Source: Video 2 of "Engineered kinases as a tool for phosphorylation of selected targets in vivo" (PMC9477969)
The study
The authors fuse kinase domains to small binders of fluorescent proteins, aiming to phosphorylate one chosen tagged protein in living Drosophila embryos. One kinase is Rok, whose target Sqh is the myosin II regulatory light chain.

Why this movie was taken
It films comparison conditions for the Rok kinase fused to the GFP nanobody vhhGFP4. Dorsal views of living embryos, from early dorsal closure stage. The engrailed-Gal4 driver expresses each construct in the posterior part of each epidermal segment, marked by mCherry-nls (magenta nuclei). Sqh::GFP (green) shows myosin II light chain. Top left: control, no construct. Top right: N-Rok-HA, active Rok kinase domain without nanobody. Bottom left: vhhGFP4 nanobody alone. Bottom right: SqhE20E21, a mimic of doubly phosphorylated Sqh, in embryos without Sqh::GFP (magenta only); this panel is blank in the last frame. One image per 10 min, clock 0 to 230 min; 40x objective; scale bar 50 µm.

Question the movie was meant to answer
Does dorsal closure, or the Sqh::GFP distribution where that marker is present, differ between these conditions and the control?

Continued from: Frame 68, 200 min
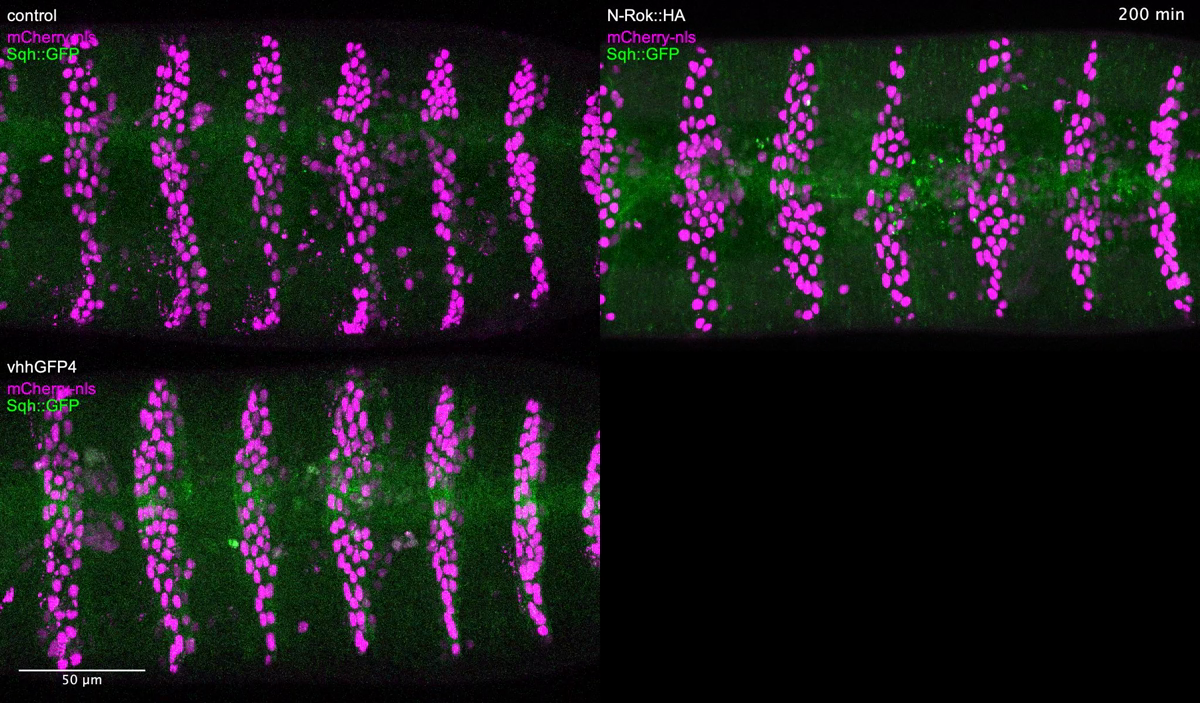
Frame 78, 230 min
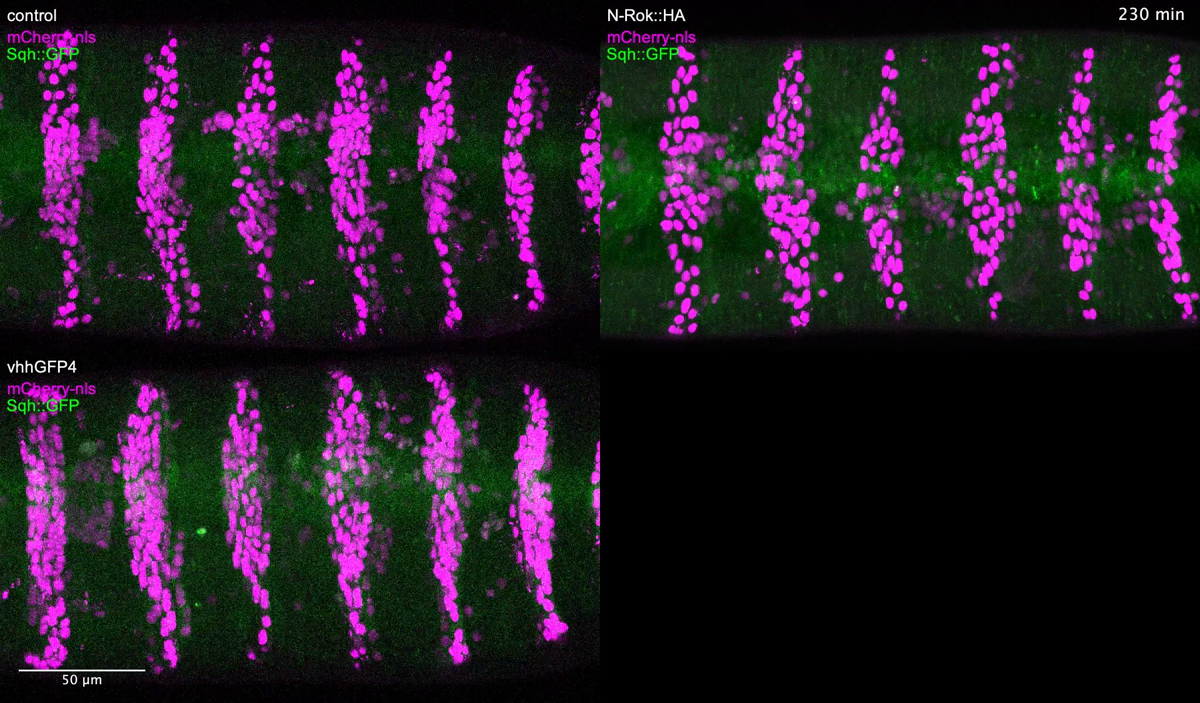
The three Sqh::GFP embryos are probably starting to move their body-wall muscles. Stripe nuclei suddenly look crowded and elongated around the body circumference with vhhGFP4 by 220 min and near the control midline at 230 min; N-Rok stripes do so at 220 min but recover by 230 min, too fast and reversible for division. The nuclear signal covers about a quarter more area in vhhGFP4 and control although the stripes do not shorten, and nuclei smear only around the circumference. The embryo therefore probably rocks during a stack, so nuclei are recorded more than once, and the epidermis need not be compressed. From other work, movement begins about 14-16 h after egg laying [PMC11175612], which fits muscle twitching.

The forward slide slows: anterior stripes advance about 4-8 µm, against 11-16 µm before, while posterior ones shift only a few micrometres, control included. The control's earlier posterior movement was therefore probably drift. The tracked sheet still lengthens 3-5% in each.

N-Rok's Sqh::GFP foci mostly disappear, so kinase does not maintain them. The vhhGFP4 focus travels about 12 µm forward while the nearest stripe moves about 5, fitting a separate deep cell, perhaps a haemocyte. Overall, N-Rok and vhhGFP4 close and remodel like the control; SqhE20E21's final sealing remains unseen.

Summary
Dorsal closure joins two epidermal sheets over the amnioserosa. From other work, amnioserosa contraction and a leading-edge actomyosin cable draw the sheets together, and zipping at the canthi seals them [PMC6027880]. At 0 min all four embryos are open. By 50 min Sqh::GFP marks a nearly continuous cable in the three labelled embryos, and myosin-rich seams extend behind the canthi. The N-Rok opening is then narrowest (about 33 µm, against 47 µm in control and vhhGFP4). N-Rok closes by 80 min, control between 90 and 100 min, and vhhGFP4 by 110 min. SqhE20E21 stripes nearly meet by 70 min, but imaging there ends before sealing can be judged.

The cable then disperses. Its Sqh::GFP remains longest where the sheets met last and is gone as a sharp line by 140 min, while a Sqh::GFP line appears at segment borders. Until about 200 min the joined epidermis slides forward and lengthens, probably pulled by head involution, then slows. From 220 min nuclei smear suddenly, probably because twitching muscles rock the embryo.

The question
The movie answers partly. N-Rok and vhhGFP4 embryos close with facing stripes aligned and no visible pucker, as in the control. N-Rok's 10-30 min lead was present at the start, and the control zips nearly as fast at similar widths, so stage explains it best. N-Rok's cable is brighter, but equally in stripes and interstripes, which argues against an effect confined to expressing cells. Sqh::GFP distribution does differ with vhhGFP4: it is about 1.2 to 1.4 times brighter in the stripes, cable included, throughout and without clumps. Nanobody binding is known to brighten GFP, so this probably does not mean more myosin [PMC12135000]. SqhE20E21 nearly closes; its stripes spread to 44 µm apart by 70 min, against 25 µm elsewhere, for an unknown reason, and its myosin is unlabelled.

The nanobody-kinase fusion, filmed in a companion movie, gives bright Sqh::GFP clumps in the stripes, late closure and mispaired stripes; none appear here. One embryo per condition cannot exclude small effects: a related free Rok domain slowed closure moderately [PMC12135000].

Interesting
1. The epidermis slides forward over deep nuclei that stay put, anterior stripes moving furthest (110 to 230 min). Head involution may stretch the sheet, mainly its non-expressing cells. I am fairly sure of the sliding, less of its cause. Laser-cutting the anterior epidermis, or filming head-involution mutants, would test it.

2. Seam Sqh::GFP fades first where zipping finished first (110 min), suggesting that contact starts a local disassembly clock. Yet three embryos that closed up to 30 min apart all lose the line at 130-140 min, which suggests a stage-wide signal too. I am moderately sure of the pattern; focus could contribute. Faster imaging with a junction marker, plus phospho-Sqh staining in several embryos, would separate contact from stage.

3. Nuclei appear crowded and stretched around the circumference in vhhGFP4 and N-Rok at 220 min and in the control at 230 min, and N-Rok recovers within 10 min. Nuclear area rises without the stripes shortening, so rocking during a stack probably images nuclei twice. I am fairly sure of this, less that muscle twitches cause it. Single-plane imaging every second with a muscle marker, with and without paralysis, would test it.

